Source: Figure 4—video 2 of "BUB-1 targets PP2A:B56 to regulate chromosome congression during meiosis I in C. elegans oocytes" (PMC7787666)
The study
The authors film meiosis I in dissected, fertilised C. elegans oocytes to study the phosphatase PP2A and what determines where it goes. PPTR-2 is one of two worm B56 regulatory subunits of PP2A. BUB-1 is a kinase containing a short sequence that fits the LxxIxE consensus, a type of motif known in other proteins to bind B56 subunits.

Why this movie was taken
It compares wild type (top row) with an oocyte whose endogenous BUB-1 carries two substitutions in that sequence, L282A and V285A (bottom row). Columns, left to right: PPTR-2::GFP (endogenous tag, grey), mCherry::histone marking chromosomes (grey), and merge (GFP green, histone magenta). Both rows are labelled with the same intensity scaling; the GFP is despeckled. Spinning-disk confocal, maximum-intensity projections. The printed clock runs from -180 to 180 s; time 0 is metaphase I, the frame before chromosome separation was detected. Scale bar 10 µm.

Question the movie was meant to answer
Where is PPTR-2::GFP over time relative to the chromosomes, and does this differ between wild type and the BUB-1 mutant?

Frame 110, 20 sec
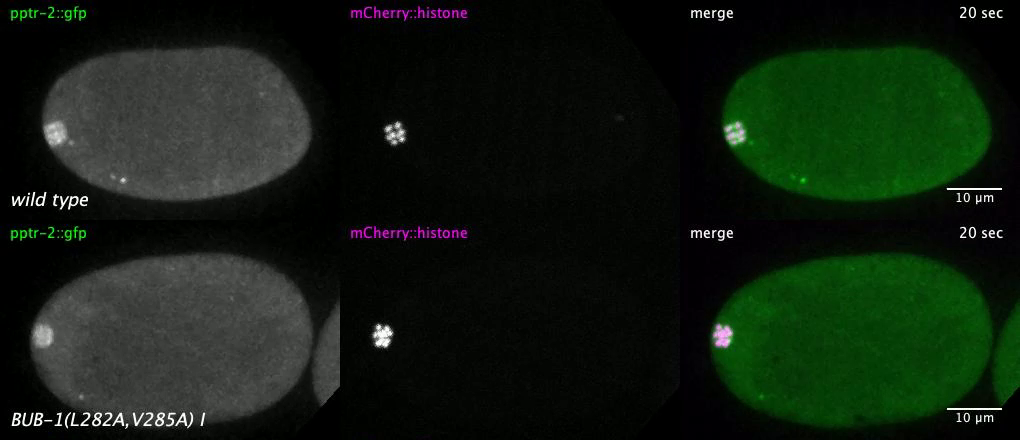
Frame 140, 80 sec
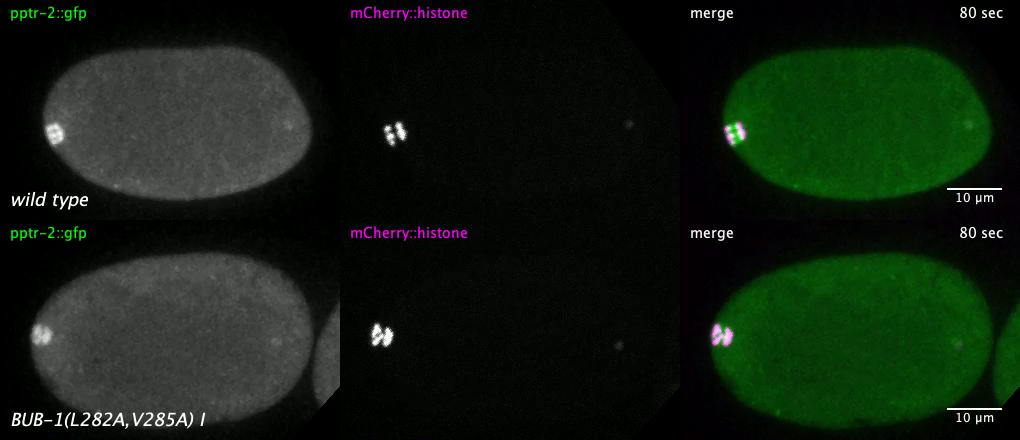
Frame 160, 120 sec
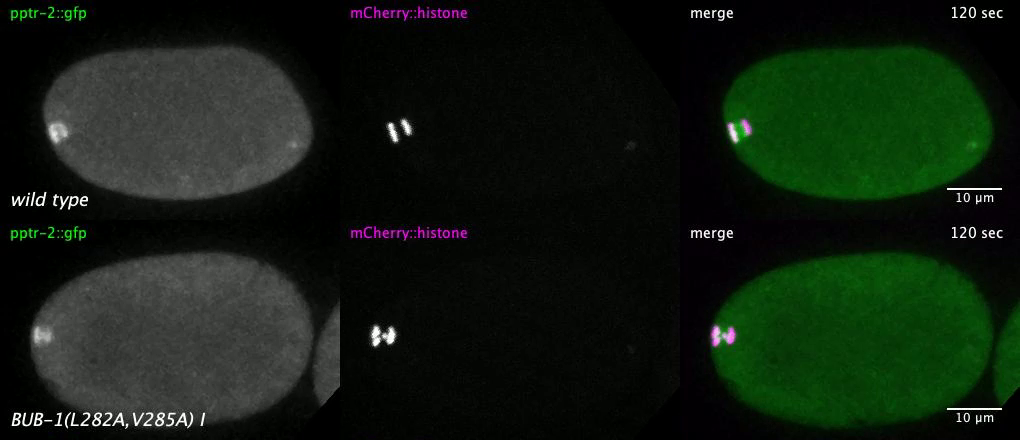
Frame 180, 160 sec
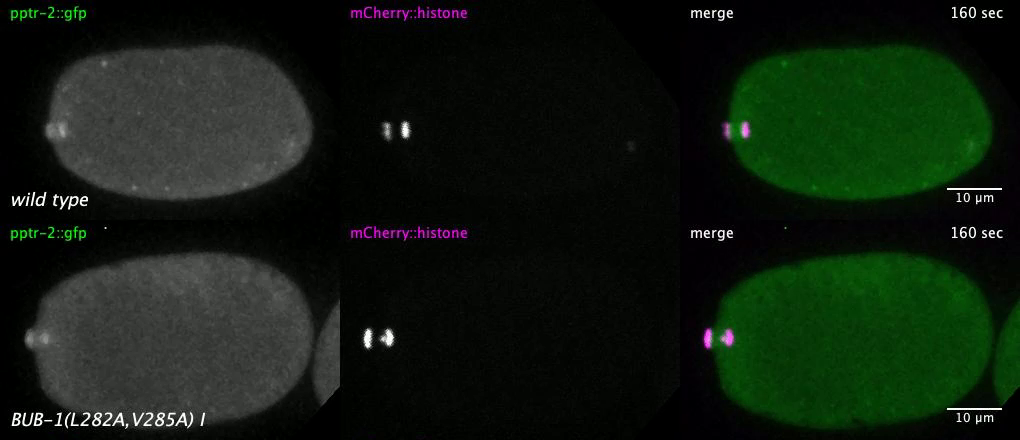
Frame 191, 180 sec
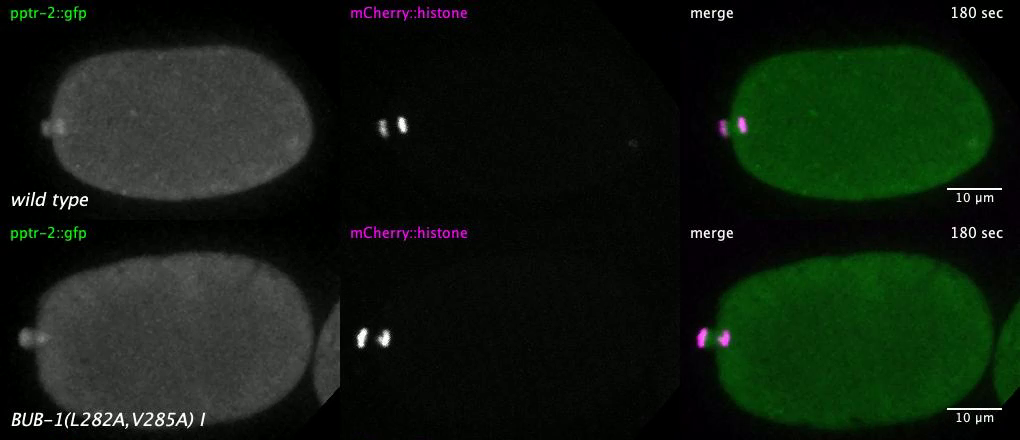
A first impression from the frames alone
A motif-independent PPTR-2 pool changes from a smooth disc at metaphase to chromosome-shaped signal in anaphase. Seen: before -20 s mutant PPTR-2 is a haze or smooth disc that barely outlines bivalents. From about 40 s its patches trace the separating sets. So PPTR-2 matches the chromosomes better after homologues release, although the BUB-1 motif is still mutated. Inference: anaphase may create or expose a second docking site, for instance through falling kinase activity, a different LxxIxE protein, or a BUB-1-dependent partner. The alternative is that the same weak binding exists throughout and is only resolved once the sets spread apart. This could mean PP2A-B56 changes receptors at anaphase onset.

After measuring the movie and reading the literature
Phosphatase subunit reaches separating chromosomes without its motif
In three worm eggs whose BUB-1 docking motif was broken, the phosphatase subunit PPTR-2 still gathered around the separating chromosomes, something the source paper already reports and links to the kinase domain of BUB-1.

First, what went against the reading. A rotated-mask correlation, meant to show when PPTR-2 starts to follow chromosomes, is not specific: motif mutants pass at 11 of 15 time points between 40 and 120 s, but controls that should lack the pool pass at 4 of 8. I cannot use it to date a switch. Raw single-plane, fast imaging and a pocket-mutant or inert GFP control do not exist in these files.

What remains is solid and simple. In the main movie the mutant PPTR-2 is a near-smooth disc around metaphase and becomes two patches by about 80 s. At 80, 100 and 120 s the gap between the sets is clearly dimmer than the sets at 8 of 9 time points in 3 of 3 motif-mutant oocytes (two L282A,V285A, one S283A). The same ratio is met at 0 of 3 in the oocyte lacking both motif and kinase domain, 0 of 3 in the kinase mutant and 1 of 9 in three wild types, where the central spindle fills the gap. In bub-1(RNAi) the signal falls to near background. The scaffold PAA-1 shows a dim version; PPTR-1 is almost absent.

So PPTR-2 has a way to anaphase chromosomes that does not need the motif but does need BUB-1. The first reader's suggestion of a BUB-1-dependent partner fits; a different LxxIxE receptor is not needed. A change of receptor exactly at anaphase onset is untested. Total signal rises smoothly through metaphase, while its texture grows about threefold and histone texture little, which leans towards real redistribution without proving it. The patches do not trace the chromosomes exactly: GFP peaks lie inside the histone peaks, 8 against 14 pixels at 80 s. A weak signal on bivalents before anaphase is possible in two oocytes (5 of 12 time points), but controls give 2 of 8.

The source paper has the finding. Figure 4G points at this signal with yellow arrows, the text calls it less affected by the mutation, Figure 7C plots the flat-to-two-peaked change and its loss in the double mutant, and the Discussion says the dependency changes during anaphase to BUB-1 dependent, motif independent and kinase-domain dependent. Figure 4-supplement 2A shows BUB-1 still present in the mutant. The nearest other paper opened, on human RepoMan, shares only the theme. Nothing major is left as new, and I score it low.

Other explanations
1. Same weak binding throughout, resolved only when sets spread (about 30% as the main cause). For: correlation at -100/-80 s in the main movie and -40/-20 s in fig7-video2; steady rise of total signal. Against: no pass at -140 or -120 s though bivalents are spread; texture growth. Neither side decisive, because controls pass 2 of 8 before 0 s.
2. A receptor independent of BUB-1 (about 5%). Against: near-background in bub-1(RNAi) (Fig. 3D) and flat in the double mutant. RNAi oocytes also have abnormal spindles, so this is not perfect.
3. Residual binding to the mutated motif (about 10%). For: Fig. 4C mutant curve is low, not zero. Against: PPTR-1 nearly absent in the same mutant; S283A behaves alike; adding kinase mutations removes it.
4. Bleed-through or channel offset (under 3%). Against: bright histone with flat GFP in the double mutant; panels at 0 px; both GFP sets are shifted inward symmetrically, which drift cannot do.
5. Loss of a diffuse spindle pool that uncovers the sets (overlaps with 1 and the best explanation; not testable in projections).

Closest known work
PMC7787666 (source, opened): same oocyte, same observation and same conclusion, plus the kinase-domain assignment. Nothing of the main claim is left as new. PMC4703885 (opened in passages): human RepoMan swaps PP2A-B56 for PP1 at anaphase when Cdk1 falls; same theme of a chromosome phosphatase switch, but there PP2A-B56 is the partner favoured before anaphase. PMC6679583 (opening only, not opened): SUMO and BUB-1 dynamics in worm oocyte anaphase. What is left as new: only an inward offset of the GFP peaks and a possible weak prometaphase signal, the latter not established.

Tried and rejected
My first report treated the rotated-mask correlation as a clean test and read prometaphase tracking from it. Rerun with finer rotations on all controls, it passed in the double mutant (6 of 15) and bub-1(RNAi) (4 of 16) and failed on the visible PAA-1 signal (1 of 16), so it is demoted and the prometaphase claim is withdrawn to 'possible'. Raw correlation was rejected because wild type, with its central-spindle pool, gives values near zero. Axis by maximum histone dip failed on many frames and was replaced by a two-cluster axis. Drift, panel offset, held frames and bleed-through were checked and rejected as causes. A check failed on a missing module; checks cropped off the spindle.

